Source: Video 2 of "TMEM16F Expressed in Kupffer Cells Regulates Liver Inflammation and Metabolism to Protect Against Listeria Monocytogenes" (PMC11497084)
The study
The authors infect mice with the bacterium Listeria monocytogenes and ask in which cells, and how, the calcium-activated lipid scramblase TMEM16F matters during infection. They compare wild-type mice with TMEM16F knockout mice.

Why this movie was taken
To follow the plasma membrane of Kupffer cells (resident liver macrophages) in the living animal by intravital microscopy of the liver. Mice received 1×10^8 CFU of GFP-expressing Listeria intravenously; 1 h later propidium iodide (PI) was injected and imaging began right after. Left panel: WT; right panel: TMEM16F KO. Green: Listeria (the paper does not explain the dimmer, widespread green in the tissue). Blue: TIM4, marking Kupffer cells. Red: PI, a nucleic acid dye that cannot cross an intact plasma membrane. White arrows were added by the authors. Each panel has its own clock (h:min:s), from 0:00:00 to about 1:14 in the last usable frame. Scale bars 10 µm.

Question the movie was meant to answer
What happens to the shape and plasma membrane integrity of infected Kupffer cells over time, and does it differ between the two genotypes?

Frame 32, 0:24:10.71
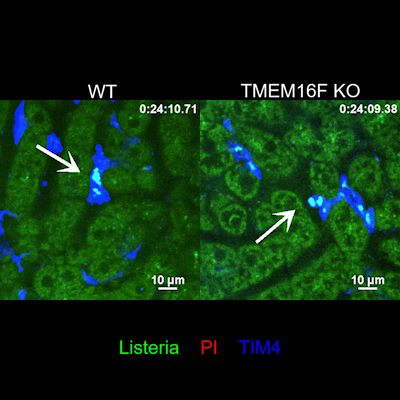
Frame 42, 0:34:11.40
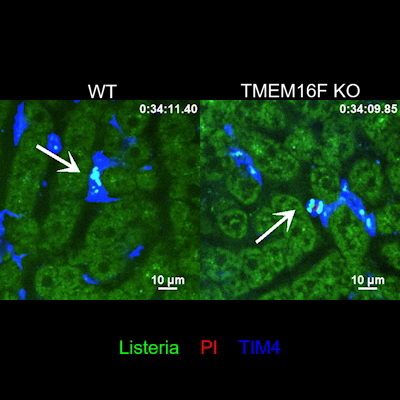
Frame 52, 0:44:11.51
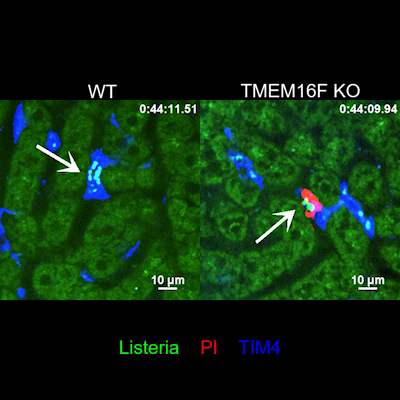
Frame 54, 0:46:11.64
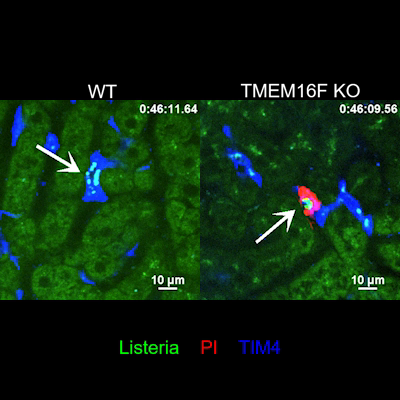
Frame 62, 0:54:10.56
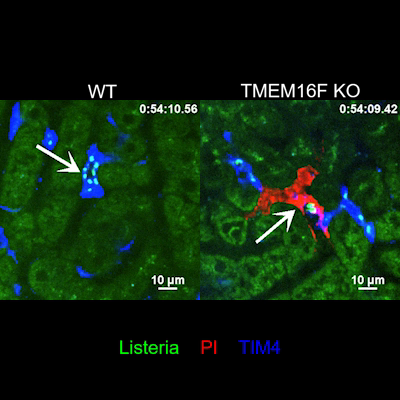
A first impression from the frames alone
Nucleic acid release has two stages: slow swelling in place, then a sudden spread about 15 minutes after the first leak. Seen: PI enters at 34 min, fills a compact body, then swells and elongates slowly to about 48 min. Between 49 and 54 min the PI-positive area roughly triples and spans nearly 50 µm. Known: simple permeabilisation stains a nucleus but need not expel it, whereas extracellular-trap release involves chromatin decondensation before expulsion. Inference: chromatin may stay caged or decondense slowly until a second barrier fails (nuclear envelope, cortex or residual cell body). The two-stage course resembles a macrophage extracellular trap more than plain lysis. PI stays bright while its area grows, so continued decondensation or dye binding, or a second source, may also contribute.

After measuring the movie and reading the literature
Dying liver macrophage leaks, then spills nucleic acid
In the one Listeria-infected liver macrophage lacking TMEM16F that could be followed, a DNA/RNA dye entered at 34 minutes, the stained body grew for about 14 minutes, and stained material then spread within about 5 minutes into a gap in the tissue, a sequence the authors already describe in words and pictures.

The tests that would name the material or its mechanism cannot be run here: there is no histone, lamin, endothelial or neutrophil label, no DNase, no z-stack and no second cell. Everything below concerns one cell in one movie.

Kupffer cells sit inside the liver's blood channels and capture Listeria. In the TMEM16F knockout panel one infected Kupffer cell admits propidium iodide (PI) at 0:34. At first all the dye lies within the TIM4-marked lobe, between the bacterial clusters, so the first leak is very probably that cell's own. The stained body grows roughly tenfold by 0:48. Between 0:49 and 0:54 PI area rises from 511 to 1512 pixels and spans about 46 µm.

Are there two stages? Total area alone does not settle it: at low thresholds one accelerating exponential fits as well as a break, and relative growth is fastest at the start. Space gives better evidence. The tissue above the cell stays at background through 0:48, then brightens over six frames, and frames 56 and 59 show the same plane, so focus is not the cause. The first reader's timing holds. 'In place' is too strict: by 0:42-0:43 about a quarter to under a half of the stained body lies outside the lobe's earlier footprint, and a thin strand has escaped below.

The late stain fills a gap that was already dark in the green tissue, perhaps the sinusoid lumen; its middle then fades while the rim persists for several minutes. Spread tends outward from the body, but weakly (rho 0.44), and detached spots appear ahead of it. A second dying cell therefore remains a serious rival.

The trap reading is not favoured over lysis. Cultured macrophages become dye-permeable minutes before they lyse (PMC5682879), so a delay followed by a spill is expected of ordinary lytic death. Neutrophil trap formation follows a similar course, and trap DNA lines liver sinusoids. PI also stains RNA, and 42-47% of early PI pixels are clipped.

The source paper already says that PI is first concentrated inside the cell and then spreads through it and outside, read as breach then lysis, and Figure 7F shows this same cell. What remains new is a delay, a rate and a fill pattern in one cell. Video 1 has no PI. The WT field shows none, but the paper's WT counts are not zero, so no genotype claim follows. The event is real and essentially published.

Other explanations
Second source (dying endothelial cell, another leukocyte, or a neutrophil trap): ~0.2, raised after the recheck. For: detached spots ahead of the fill at f57-59 and weak outward order; red sum (core plus outer mask) rises from 128k to 263k over f56-62, partly a clipping effect; late rim could be endothelium; neutrophil traps line liver sinusoids. Against: first PI wholly within the TIM4+ lobe, the growing body touches the region that fills, and core red falls 109k to 85k meanwhile (clipped). Neither cell type was labelled.
Macrophage extracellular trap: ~0.12. For: swelling then expulsion resembles NETosis phases. Against: plain permeabilisation then rupture predicts the same course; PI also binds RNA; none of the specific markers is available.
Off-plane material drifting in: ~0.06. Against: matched planes f56/f59 and dim frames 53-54 without spread. Entry from above or below during 49-54 min cannot be excluded without z.

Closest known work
Nearest: PMC11497084 (source; passages and Fig 7 opened): same cell, same order of events. Left as new: only the measured delay, the rate, and the fill-then-rim pattern, in 1 cell.
Nearest outside: PMC5682879 (opened, passages): single macrophages in pyroptosis become dye-permeable minutes before lysis; in vitro, gasdermin-driven, no sinusoid.
PMC6294780 (opened, passages): staged macrophage pyroptosis; rupture scored as dye entry.
PMC6138659 (opened, passages): neutrophil chromatin swells inside the cell, then membrane ruptures (~56 and ~116 min after PMA); different cell and trigger.
PMC4389265 (opened, passages): extracellular DNA lining liver sinusoid walls from neutrophil traps in vivo; also Sytox-positive Kupffer cells without histone/elastase signal.
PMC9313019 (opened, passages): PI-positive Kupffer cells in vivo after adenovirus; counted; no spread described in the passages read.
PMC11962252, PMC8732379, PMC12350110 (opened, passages): macrophage traps in culture, not Kupffer cells in vivo.
PMC10657445 (opened, passages): swelling triggers NINJ1 oligomerisation; possible rupture mechanism, untested here.

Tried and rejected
Focus drift as the cause: rejected by matched planes f56/f59 and dim frames 53-54. Break in total PI area as proof of two stages: not robust to threshold. Conservation of integrated PI: abandoned, clipped pixels. Clear outward front, claimed in my first draft from fixed-threshold onset: downgraded to a tendency after the half-maximum test and the detached spots. 'About half outside TIM4 by 0:41': withdrawn, since TIM4 loss, threshold (0.50-0.68 TIM4+ at f49-51 for blue cut-offs 60-90) and unreliable registration at f47-49 affect it; replaced by the footprint test at f50-51. Darkness of the gap: 0.9% in a first test with overlays included, 1.5% in a cleaned one. Extent of 185 px: contaminated by overlay text. Neutrophil as first PI body: disfavoured, not excluded. Automatic scale bar search failed.

